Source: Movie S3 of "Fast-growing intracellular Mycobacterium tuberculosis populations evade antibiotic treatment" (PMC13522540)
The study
The authors film human iPSC-derived macrophages (KOLF2 line) infected with Mycobacterium tuberculosis (Mtb) H37Rv, track single macrophages, and measure the bacterial content of each over days, with or without antibiotics.

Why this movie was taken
It shows example tracked cells used to sort single-cell bacterial signal curves. Three rows, one macrophage each, carry the authors' printed category headings. Left: confocal crop; macrophages express EGFP (green), Mtb expresses E2-Crimson (magenta). The yellow outline marks the followed cell; the printed Mtb value is the bacterial fluorescence area in µm². Right: that area plotted against time (raw points, green LOWESS smoothed curve, dotted lines at doubling points with intervals in hours). Imaging began after about 24 h of infection setup; the printed clock runs 0.0 to 74.0 h, about 1 h per distinct frame. Scale bar 20 µm. The strain (wild type or ΔRD1) and any drug treatment of these cells are not stated for the movie.

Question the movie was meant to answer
How does the bacterial signal inside each outlined macrophage change over time, and what visible events accompany any change?

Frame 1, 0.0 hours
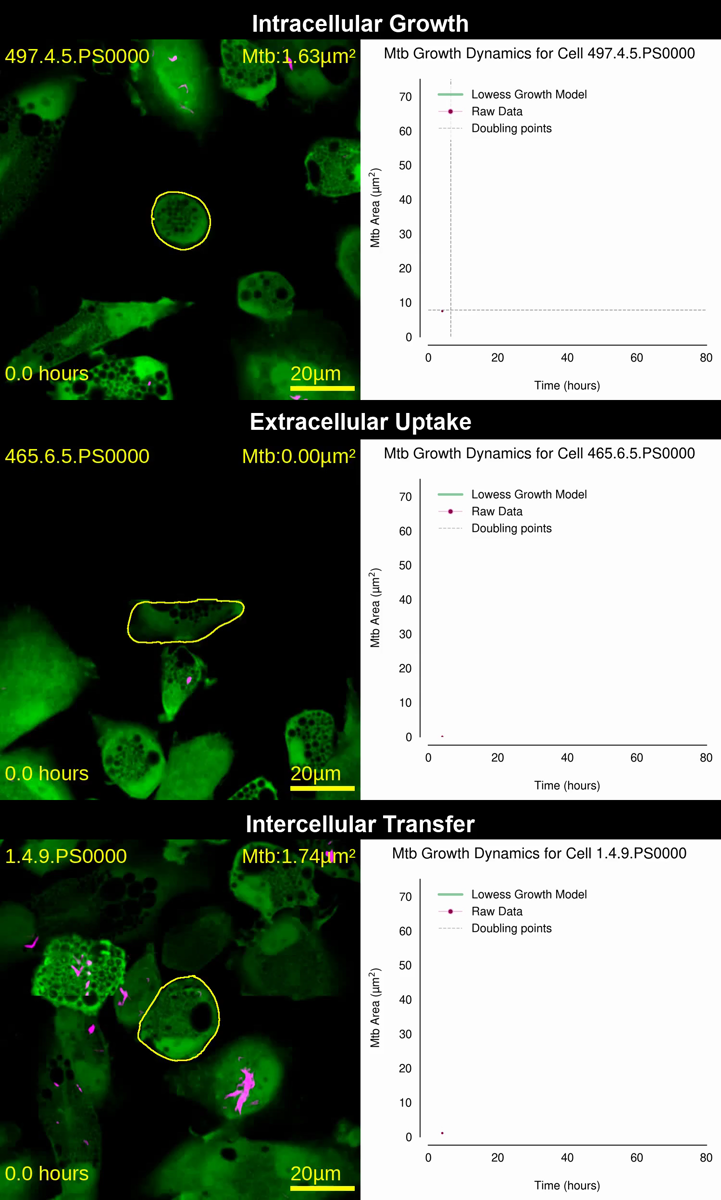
Each human macrophage is a phagocyte that engulfs Mtb into a phagosome and would normally acidify and digest it. From other work, Mtb slows phagosome maturation, can damage the membrane through ESX-1 (lost in ΔRD1), and replicates in iPSC-derived macrophages in an RD1-dependent way (PMC7710011), doubling in roughly a day when unrestrained. A macrophage's load can therefore rise by bacterial division, by engulfing free bacteria, or by taking up bacteria from another macrophage or its remains. Following single cells is meant to separate these routes. E2-Crimson area reports bacterial mass, not viability, and the printed area can include dim or out-of-plane bacteria that the displayed plane does not show.

About a day into infection, the three followed macrophages are intact, their cytosol filled with EGFP, and carry little or no bacterial signal. The first is rounded and reads 1.63 µm², about one or two bacilli, although none is visible inside it, so its starting load is uncertain. The second reads zero, but the field edge cuts off much of it, and a small macrophage beside it holds a compact bacterial spot. The third reads 1.74 µm² and sits among heavily infected neighbours, one with a large bundle of bacteria and another with several bacilli, so a source for transfer is close by. Many macrophages, infected or not, contain round EGFP-excluding compartments, probably vacuoles or lipid droplets, so vacuolation alone does not mark infection.

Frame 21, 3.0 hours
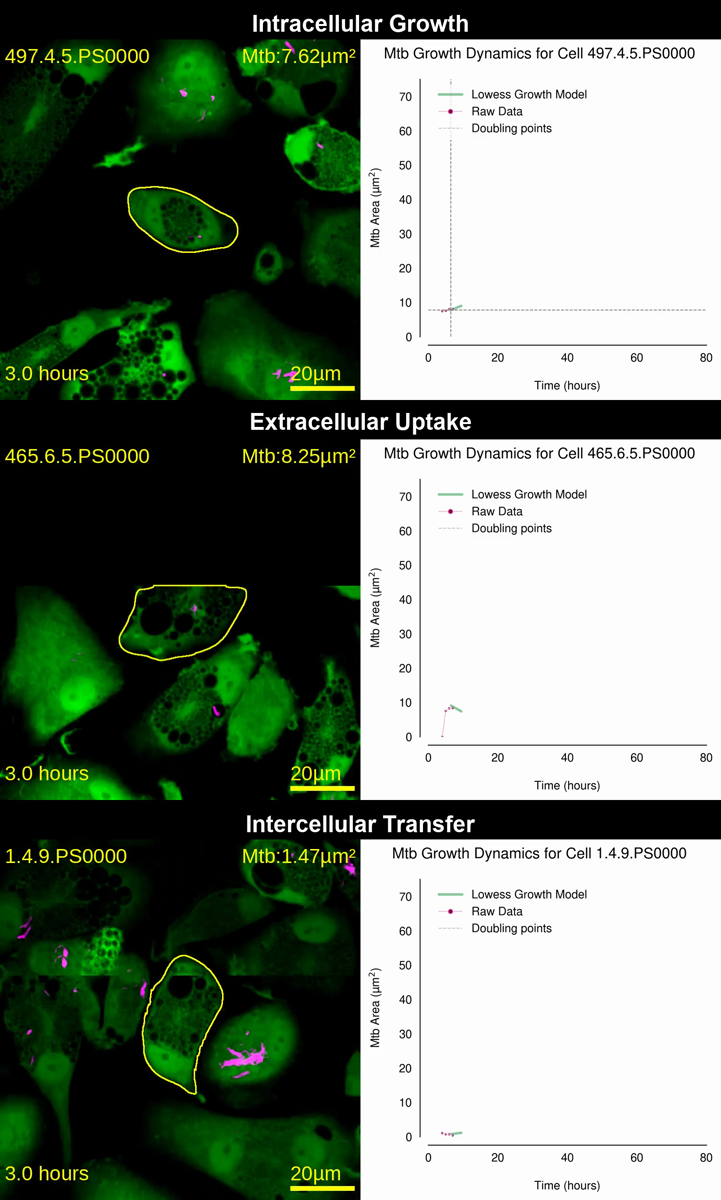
The second macrophage now shows Mtb, probably because its infected part has come into view rather than because it has just eaten. It reads zero for the first two hours, then 8.25 µm² at 3 h. Mtb's roughly day-long doubling cannot do this, but through 2 h the field edge cuts the cell off just behind its large vacuoles. As more of it enters the field, its visible area grows by about a fifth in the last hour, and the cluster appears in the newly exposed inner cytoplasm. Uptake remains possible, but no capture is visible. The infected small neighbour leaves its place by 1 h, and its fate is unclear.

The first macrophage alternately rounds and spreads as its reading climbs from 1.63 to 7.62 µm², too fast for growth. Its bacilli become visible only at 3 h, when it is spread, although the reading was already 7.46 at 2 h, so it probably held bacteria out of plane while rounded. An early uptake cannot be excluded.

The third macrophage stays near 1 to 2 µm² as it elongates beside the neighbour carrying the large bundle. That bundle remains inside its host, so no transfer from it is evident.

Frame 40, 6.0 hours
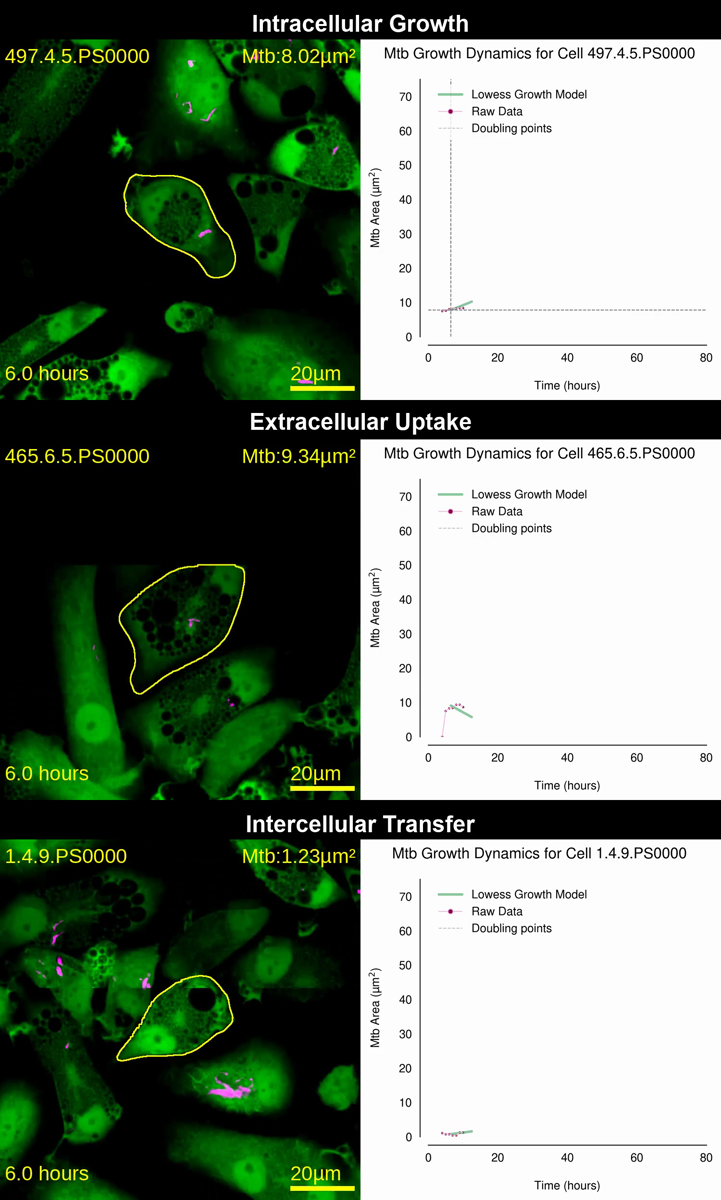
The second macrophage's bacterial load has levelled off now that most of the cell is in view. Its visible area reaches a plateau by 5 h, and its reading stays between 7.46 and 10.06 µm², ending at 9.34, with the Mtb cluster held among its vacuoles. A step that stops when the cell has entered the field fits bacteria it already carried; a single earlier uptake would give the same plateau, and rapid division would not.

The first macrophage spreads, rounds up at 5 h, then sends out a broad protrusion, so carrying bacilli has not stopped its cytoskeleton from remodelling. Its rod-like Mtb cluster becomes clearer while the area only wavers between 7.62 and 8.92 µm², probably because the bacteria move through focus. Three hours is too short to detect slow growth above these fluctuations.

The third macrophage falls to 0.02 µm² and returns to 1.23, with no distinct bacilli inside. Such values probably reflect detection limits rather than clearance and reinfection. Its heavily infected neighbour stays intact and keeps its bundle, so there is still no visible transfer.

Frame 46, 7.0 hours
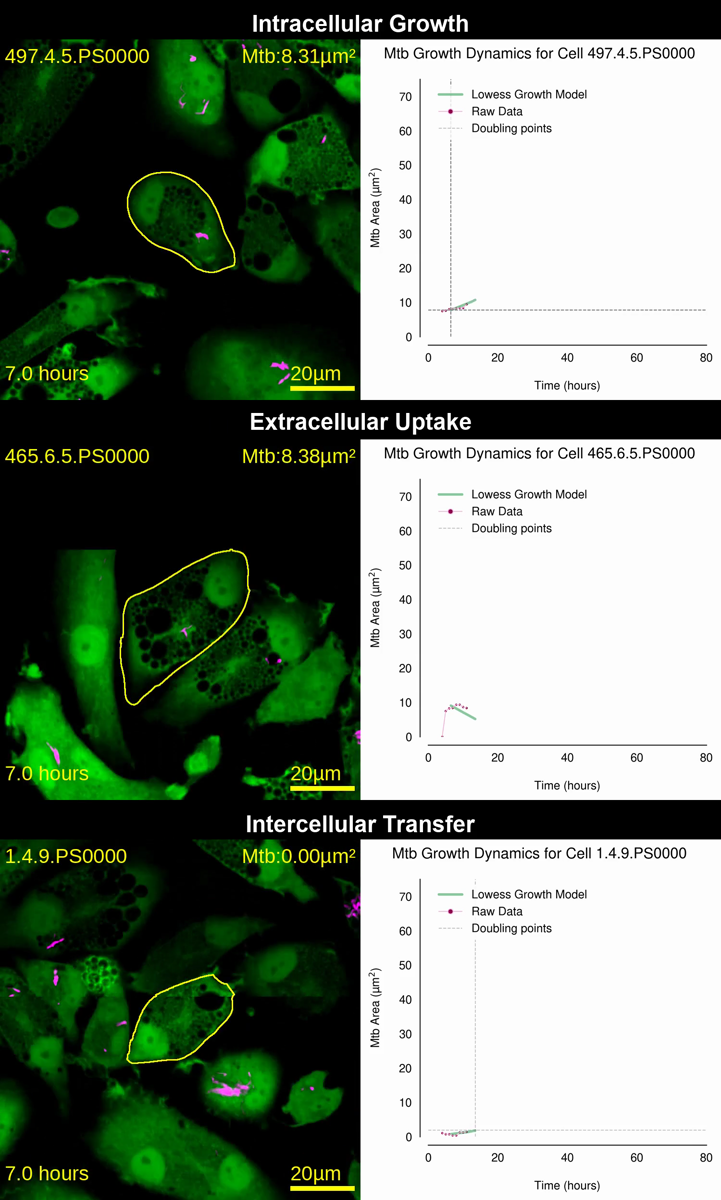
The two macrophages that clearly carry bacteria are holding a near-constant Mtb load, with no sign of a burst of division or further acquisition. The first reads 8.31 µm² as it draws in its broad protrusion to a short taper and keeps its bacilli beside the vacuolated cytoplasm. The second spreads, and its Mtb cluster stays among the vacuoles. Its slip from 9.34 to 8.38 µm² is within the earlier scatter, so bacterial killing need not be invoked. It now lies close against another infected macrophage whose bacteria border a vacuole, but that cell keeps its own bacteria and contact alone does not show transfer.

The third macrophage reads zero and shows no distinct bacilli, although its plot now marks a doubling near 2 µm². At so low a signal, that mark is weak evidence for replication. The neighbour remains intact, with its large bundle inside, so the likely source of transfer has not released its bacteria.

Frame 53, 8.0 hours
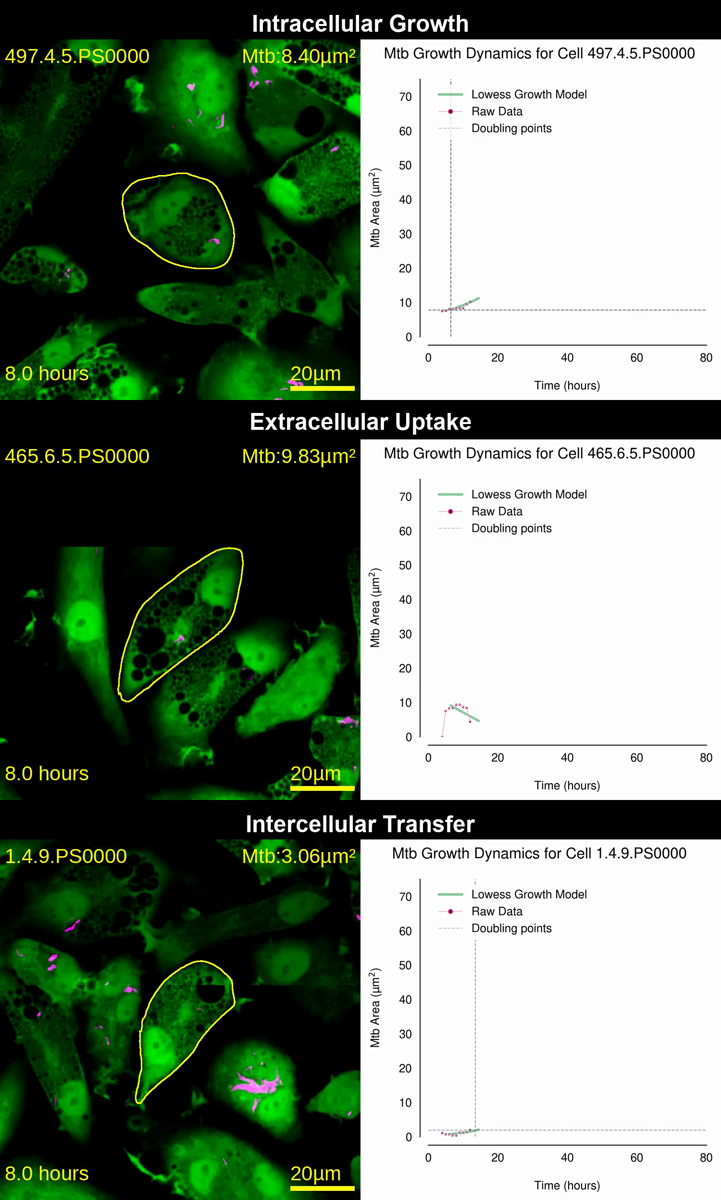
The third macrophage now shows a small Mtb signal inside its cytoplasm, but this is not yet convincing transfer. Its reading goes from zero to 3.06 µm², slightly above its earlier range, and only a faint speck is visible near the large vacuole. A bacillus drifting into focus explains this as well as a small uptake, whereas growth cannot act this fast. The cell meanwhile elongates and draws out a narrow tail. The heavily infected neighbour remains separate and intact; its bundle looks broader, probably because the filaments have reoriented or shifted in focus.

The first macrophage rounds up with its load steady at 8.40 µm², so its shape still changes independently of bacterial mass.

The second narrows and pulls partly away from its infected neighbour, whose bacteria are no longer visible in this plane. Its own reading of 9.83 µm² remains within its plateau, giving no good evidence that it took them. The plotted points lead the printed clock by about two hours, so the latest one, near 5, does not contradict the present reading.

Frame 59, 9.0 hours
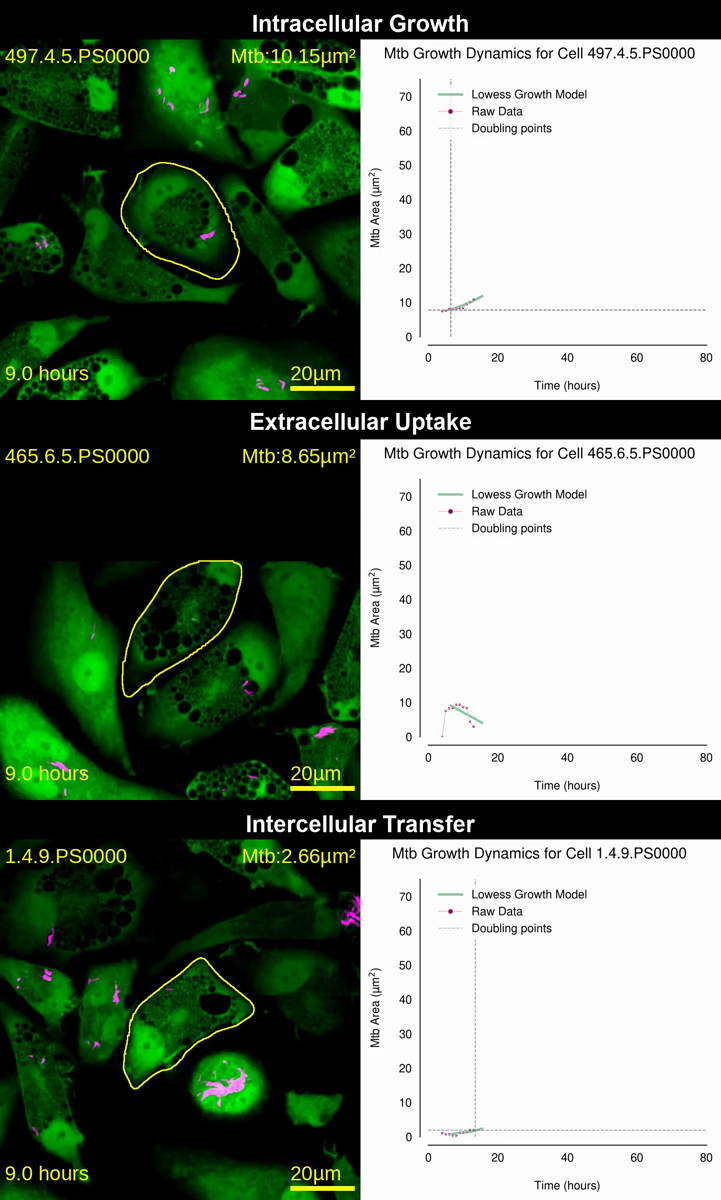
The third macrophage does contain Mtb: a short, rod-like bacterium is now distinct in its cytoplasm, where at 8 h there was only a speck near the large vacuole. The reading of 2.66 µm² fits one or a few bacilli coming into focus, so new uptake is not required. The cell draws in its tail and broadens. The heavily infected neighbour contracts into a compact, bright sphere, possibly from detachment or early stress, but it retains EGFP and its bundle, so it has neither visibly lysed nor released bacteria.

The first macrophage's cluster looks longer, and its 10.15 µm² exceeds the earlier plateau, a possible first sign of slow replication.

The second macrophage's cluster is no longer visible, although its reading holds at 8.65 µm². Loss of focus is therefore the likeliest reason, since the printed area evidently counts bacteria that the displayed plane does not show. Bacteria reappear in its neighbour, probably also by refocusing, since that cell carried them earlier, so neither killing nor transfer need be invoked.

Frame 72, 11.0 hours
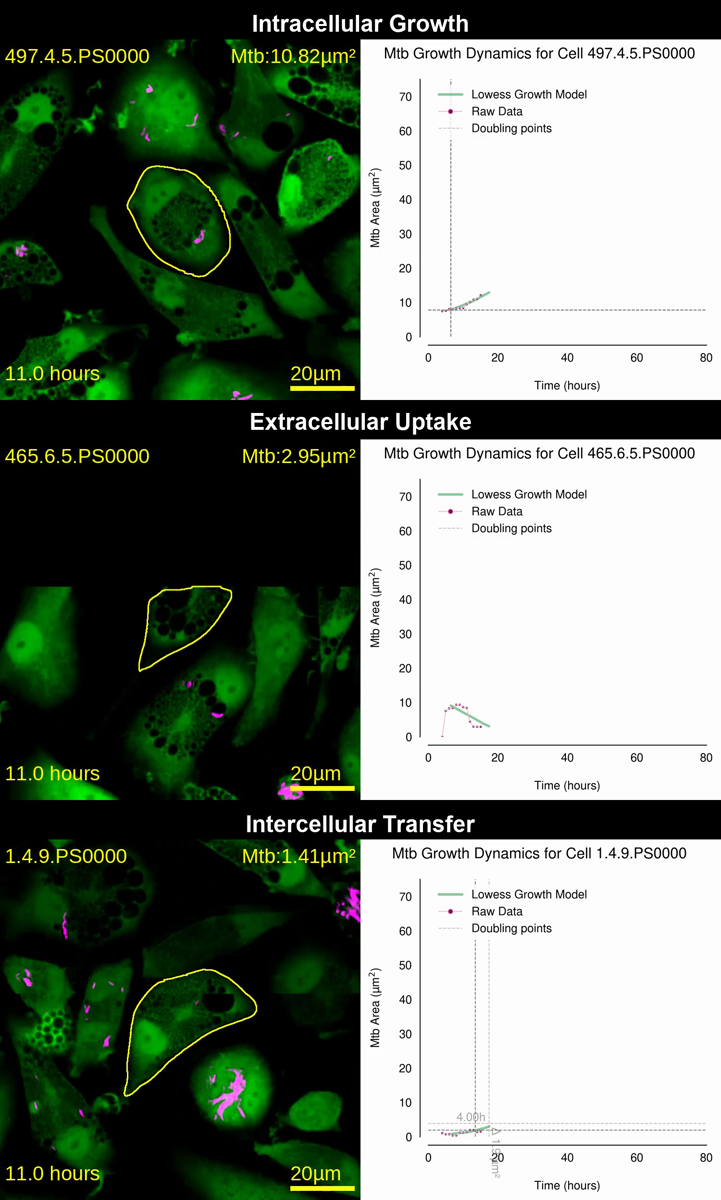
The second macrophage now reads a much lower Mtb load, falling from 8.65 to 4.45 and then 2.95 µm², but this is weak evidence of killing. The cell draws away from its infected neighbour, leaving a gap, and slides past the field edge until only a small vacuolated part remains visible, about half of what was in view at 9 h. Bacteria have therefore probably left the field. The neighbour shows a second bacterial spot on its facing side from 10 h. Transfer is possible but unseen, and refocusing could produce the same result.

The first macrophage keeps its cluster at 9.43 to 10.82 µm², compatible with slow growth.

The third reads 0, then 1.41 µm², with its rod no longer distinct. The marked 4 h doubling is too fast for Mtb division and probably reflects detection scatter or the smoothing of the curve. Its rounded neighbour stays intact and retains its bundle.

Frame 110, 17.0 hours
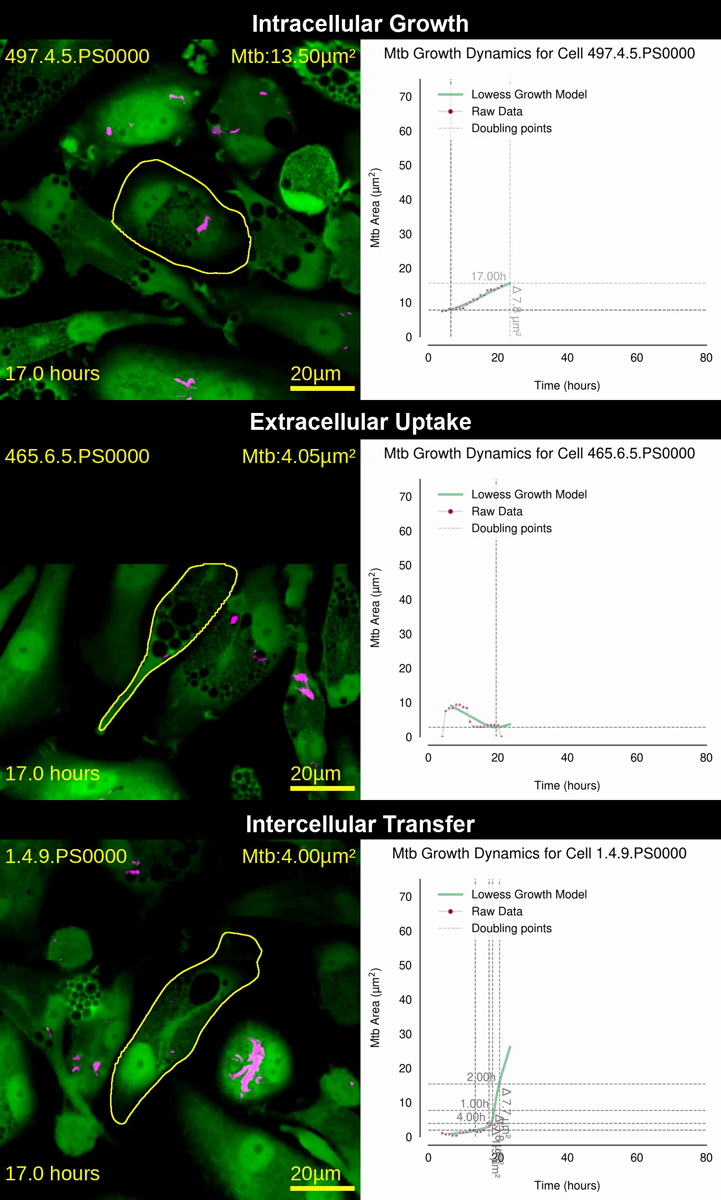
The first macrophage's Mtb are most likely replicating inside it. Their area climbs gradually from 10.82 to 13.50 µm², levelling near 13.8 at 15 to 16 h. The bacteria remain one compact cluster beside the vacuoles, with no visible capture of others. The marked 17 h doubling is slow enough for division, and the host stays intact and motile.

The second macrophage elongates and trails a thin tail back into the field, again close to its infected neighbour. It reads 2.10 to 4.40 µm² but shows no distinct bacteria within its outline, while a spot lies just across the border in the neighbour. Neither regrowth nor transfer is established.

The third macrophage fluctuates between 0.20 and 5.94 µm², showing only faint specks, consistent with bacteria near the detection limit. Its rounded neighbour remains separate, EGFP-filled and loaded. The fitted curve nevertheless shoots to about 26 µm², beyond anything yet measured in the cell, so the doublings of 1 to 4 h marked on its steep rise are products of smoothing rather than of division.

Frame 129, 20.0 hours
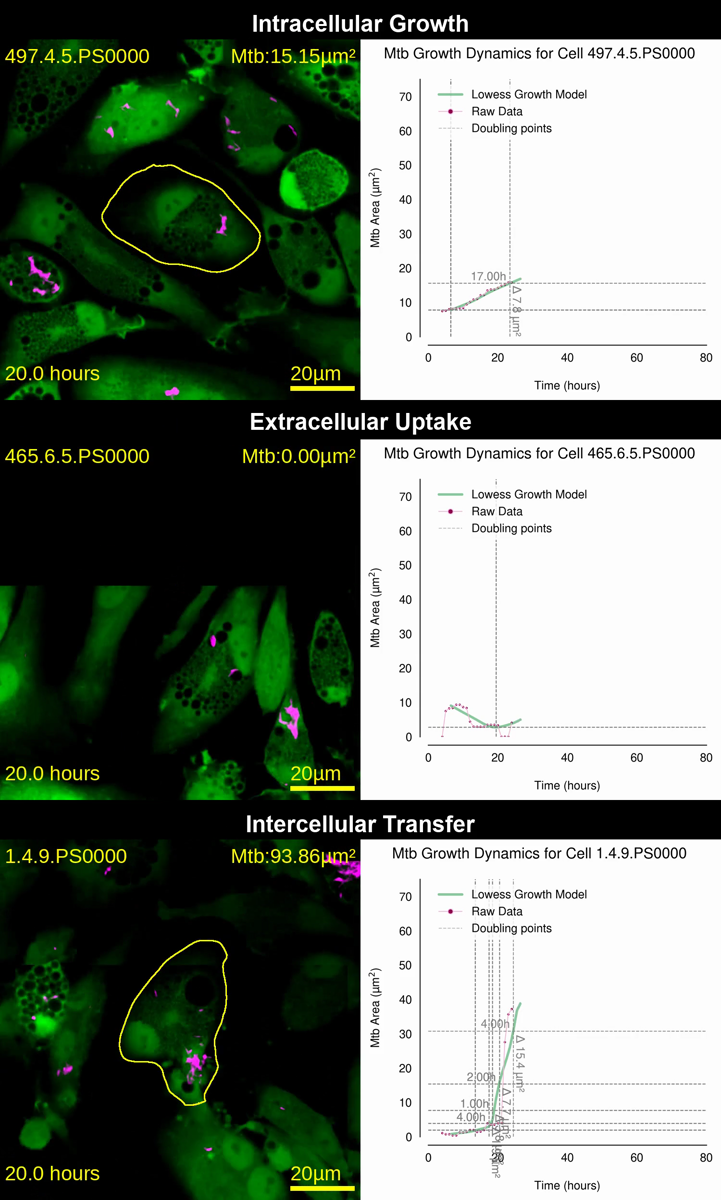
The third macrophage has reached the remains of its dying neighbour and is taking up Mtb from them. At 18 h the neighbour is still a rounded, EGFP-filled cell holding its bundle. By 19 h it has broken into bright EGFP fragments with a few bacteria in focus, so it died within about an hour, perhaps from its heavy load. By 20 h the tracked macrophage's outline extends into that site, where a large bacterial cluster spans the junction between its cytoplasm and a vacuolated body. That body could be a feeding lobe, but could also be a second phagocyte or debris included in the outline. The reading leaps from 2.08 to 93.86 µm², far too fast for division, yet only about 26 µm² of bacteria is visible, so the amount is uncertain. Engulfment of infected remains fits best, although the capture itself falls between frames. The jump also supports smoothing as a source of the earlier short doublings.

The first macrophage's compact cluster reaches 15.15 µm², continuing slow replication.

The second macrophage leaves the field by 19 h, so its zero does not mean clearance.

